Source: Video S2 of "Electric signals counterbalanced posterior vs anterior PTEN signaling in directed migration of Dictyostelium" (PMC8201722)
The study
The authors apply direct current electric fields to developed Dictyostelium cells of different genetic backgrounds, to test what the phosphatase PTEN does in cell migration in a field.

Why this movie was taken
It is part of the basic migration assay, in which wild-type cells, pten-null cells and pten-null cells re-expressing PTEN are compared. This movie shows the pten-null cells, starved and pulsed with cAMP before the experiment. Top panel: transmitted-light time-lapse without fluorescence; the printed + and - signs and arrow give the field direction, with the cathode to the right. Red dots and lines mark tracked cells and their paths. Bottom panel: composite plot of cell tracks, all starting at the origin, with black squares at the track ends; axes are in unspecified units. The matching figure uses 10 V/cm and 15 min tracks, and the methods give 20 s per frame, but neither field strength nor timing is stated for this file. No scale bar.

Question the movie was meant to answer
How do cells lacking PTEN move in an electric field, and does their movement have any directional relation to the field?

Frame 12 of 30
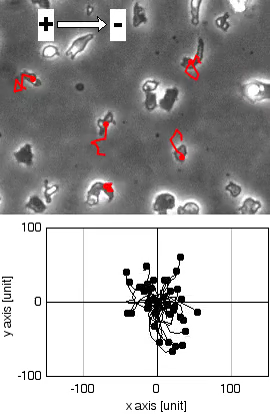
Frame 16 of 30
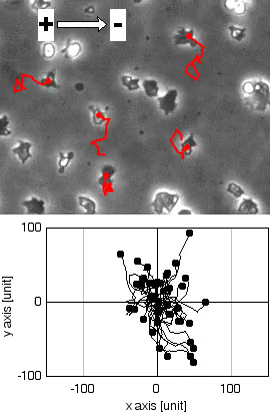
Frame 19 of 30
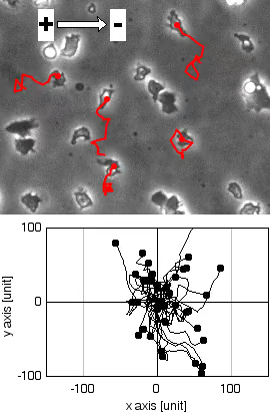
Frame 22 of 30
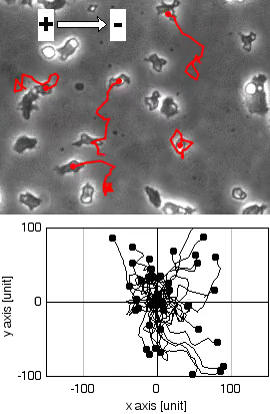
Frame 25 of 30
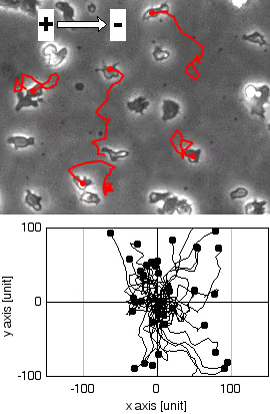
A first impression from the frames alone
Some cathodal tracks travel as near-identical pairs, so the lean may rest on fewer independent cells than it seems. Frames: several long cathodal tracks share the same bends and keep nearly coincident endpoints. Two in the lower cathodal bundle stay close through frames 19-27, and another pair on the opposite side stays together through about frames 23-30. A near-coincident anodal pair also appears at frames 12-15. All tracks start at the origin, so matching paths mean matching displacements. Inference: these could be adhering neighbours moving as a unit (developed Dictyostelium cells stream), one cell tracked twice, or chance. Because only about ten endpoints carry the lean, non-independent pairs would weaken the evidence for it. If they are real, contact-coupled cells may hold a heading better than single mutants.

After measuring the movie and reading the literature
Side-by-side mutant cell tracks may be chance
Two pairs among 44 long tracks of PTEN-lacking amoebae in an electric field run loosely side by side, which chance could produce but the plot cannot prove, and removing them hardly changes the weak drift toward the cathode.

Starved Dictyostelium cells can stream head to tail, so tracks that run together might be cells following one another and not independent responders to the field. The first reader saw such pairs among pten-null tracks and asked whether the weak cathodal lean leans on them.

What is seen: two of the three claimed pairs do travel together, but loosely. In the lower bundle two tracks stay 4-20 axis units apart over frames 9-27; in the upper bundle two tracks stay within 14 units over frames 13-25. The anodal pair is two nearly stationary endpoints.

What is not settled is why. The decisive test, finding the source cells and asking whether they touched, cannot be run: searching the displayed field for them did no better than searching for mirrored copies. I therefore asked whether there are more pairs than chance gives. Mirroring tracks across the field axis keeps each cell's response to the field but breaks partnerships. Within 14 units there are 4 pairs against 2.1 expected (p 0.06), within 12 there are 2 against 1.0; corrected over cut-offs, p is 0.087. Five tracks start a turn together at frame 14, where mirrored sets average 3.4 (p 0.06). Both results sit just short of significance in the direction of real coupling, and the pair test would notice two planted follower pairs only 17% of the time. So widespread pairing is unlikely, but one or two true pairs cannot be excluded. Wild-type and rescue plots show no excess.

One cell tracked twice is unlikely, because simulated duplicates with 2-3 unit click error stay mostly within 11 units. Drift is absent in the displayed field but unchecked elsewhere.

The practical worry can be answered for this plot. Keeping one track per pair moves mean cosine from 0.13 to 0.11, and dropping four tracks gives 0.08. All are statistically indistinguishable from zero, while the same measurement gives 0.94 for wild type and 0.85 for rescue. The pairs therefore do not make or break the lean; this plot is too small to establish one. The paper's own values differ: about 0.47 in Fig. 1g and about 0.2 by 300 s in Fig. 4b, over different durations.

Fig. 1e plots these same tracks; the passages searched do not discuss pairing. Contact following is already described in Dictyostelium. I think chance is the likeliest cause, at about 55%, with neighbour following at about 35%.

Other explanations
1) Neighbours moving in contact or in file: about 35%. For: five tracks turn together from frame 14 (p 0.06); correlation of 24/32 rises from 0.58 at zero lag to 0.70 with track 24 one or two frames behind; cells in the displayed field touch; tail-following is known in Dictyostelium. Against: the lag profile is broad (0.37-0.70 over five frames either way); the 1 lasting close pair I followed in the displayed field hardly travels over frames 7-30. The needed test, starting separation and contact of the source cells, could not be done: mask matching scored 0.70 and 0.64 for tracks 24 and 32, against 0.75 and 0.73 for their best mirrored copies. A control track scored 0.95 beside red track 0 (mirrors up to 0.82), but control track 38 failed.
2) One cell tracked twice: about 5%. Simulated duplicates with 2-3 unit click error have median separation 3-5 units, 95% below 7-11; 5-unit error would reach 17.5. Real pairs reach 20 and about 30, though the 30 is in the crowded core where linking is less safe.
3) Drift or flow in an undisplayed field: about 5%. It could make several tracks turn together. Debris in the displayed field moves about 1 pixel, and mean correlation over all outer pairs is 0.05, but other fields cannot be checked.

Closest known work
Nearest, opened by keyword: PMC7213982, contact-following locomotion in Dictyostelium, single-file movement also described for wild-type streams. Same: possible head-to-tail co-movement. Differs: non-chemotactic KI mutant, no field, contact seen directly. What would be left as new is contact-following in pten-null cells in a field, which is untested here.
PMC6679393 (opened by keyword): Dictyostelium electrotaxis restricted to 'motile isolated cells', which removes this worry by design; no pair analysis in passages read.
PMC7500600 (opened by keyword): developed cells in a field; no pair analysis in passages read.
PMC4172592 (opened by keyword): ptenA-null behaviour; passages read do not treat paired movement.
PMC12044391, PMC9582662 (abstracts only): cell-cell interactions and velocity alignment in electrotaxis of corneal epithelial cells and osteoblasts.

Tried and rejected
Could not be run: mapping paired tracks to source cells, and comparing contacting with isolated cells. Mask matching was tried and is too unspecific; direct matching of red tracks to the plot gave no clean fit, and with an offset only red tracks 0 and 4 matched usefully.
Considered and found unlikely: double tracking (jitter simulation) and displayed-field drift.
Went against my chance reading: laxer pair test p 0.013 (3 of its 6 hits fell out under the 40-unit rule), co-turning p 0.06, and low power. My first draft called the reader's interpretation not supported; the power test made me weaken that to cannot tell.
Limits: overlapping squares hide endpoints near the origin, and identities there are unreliable. A search for non-independent tracks found nothing relevant.

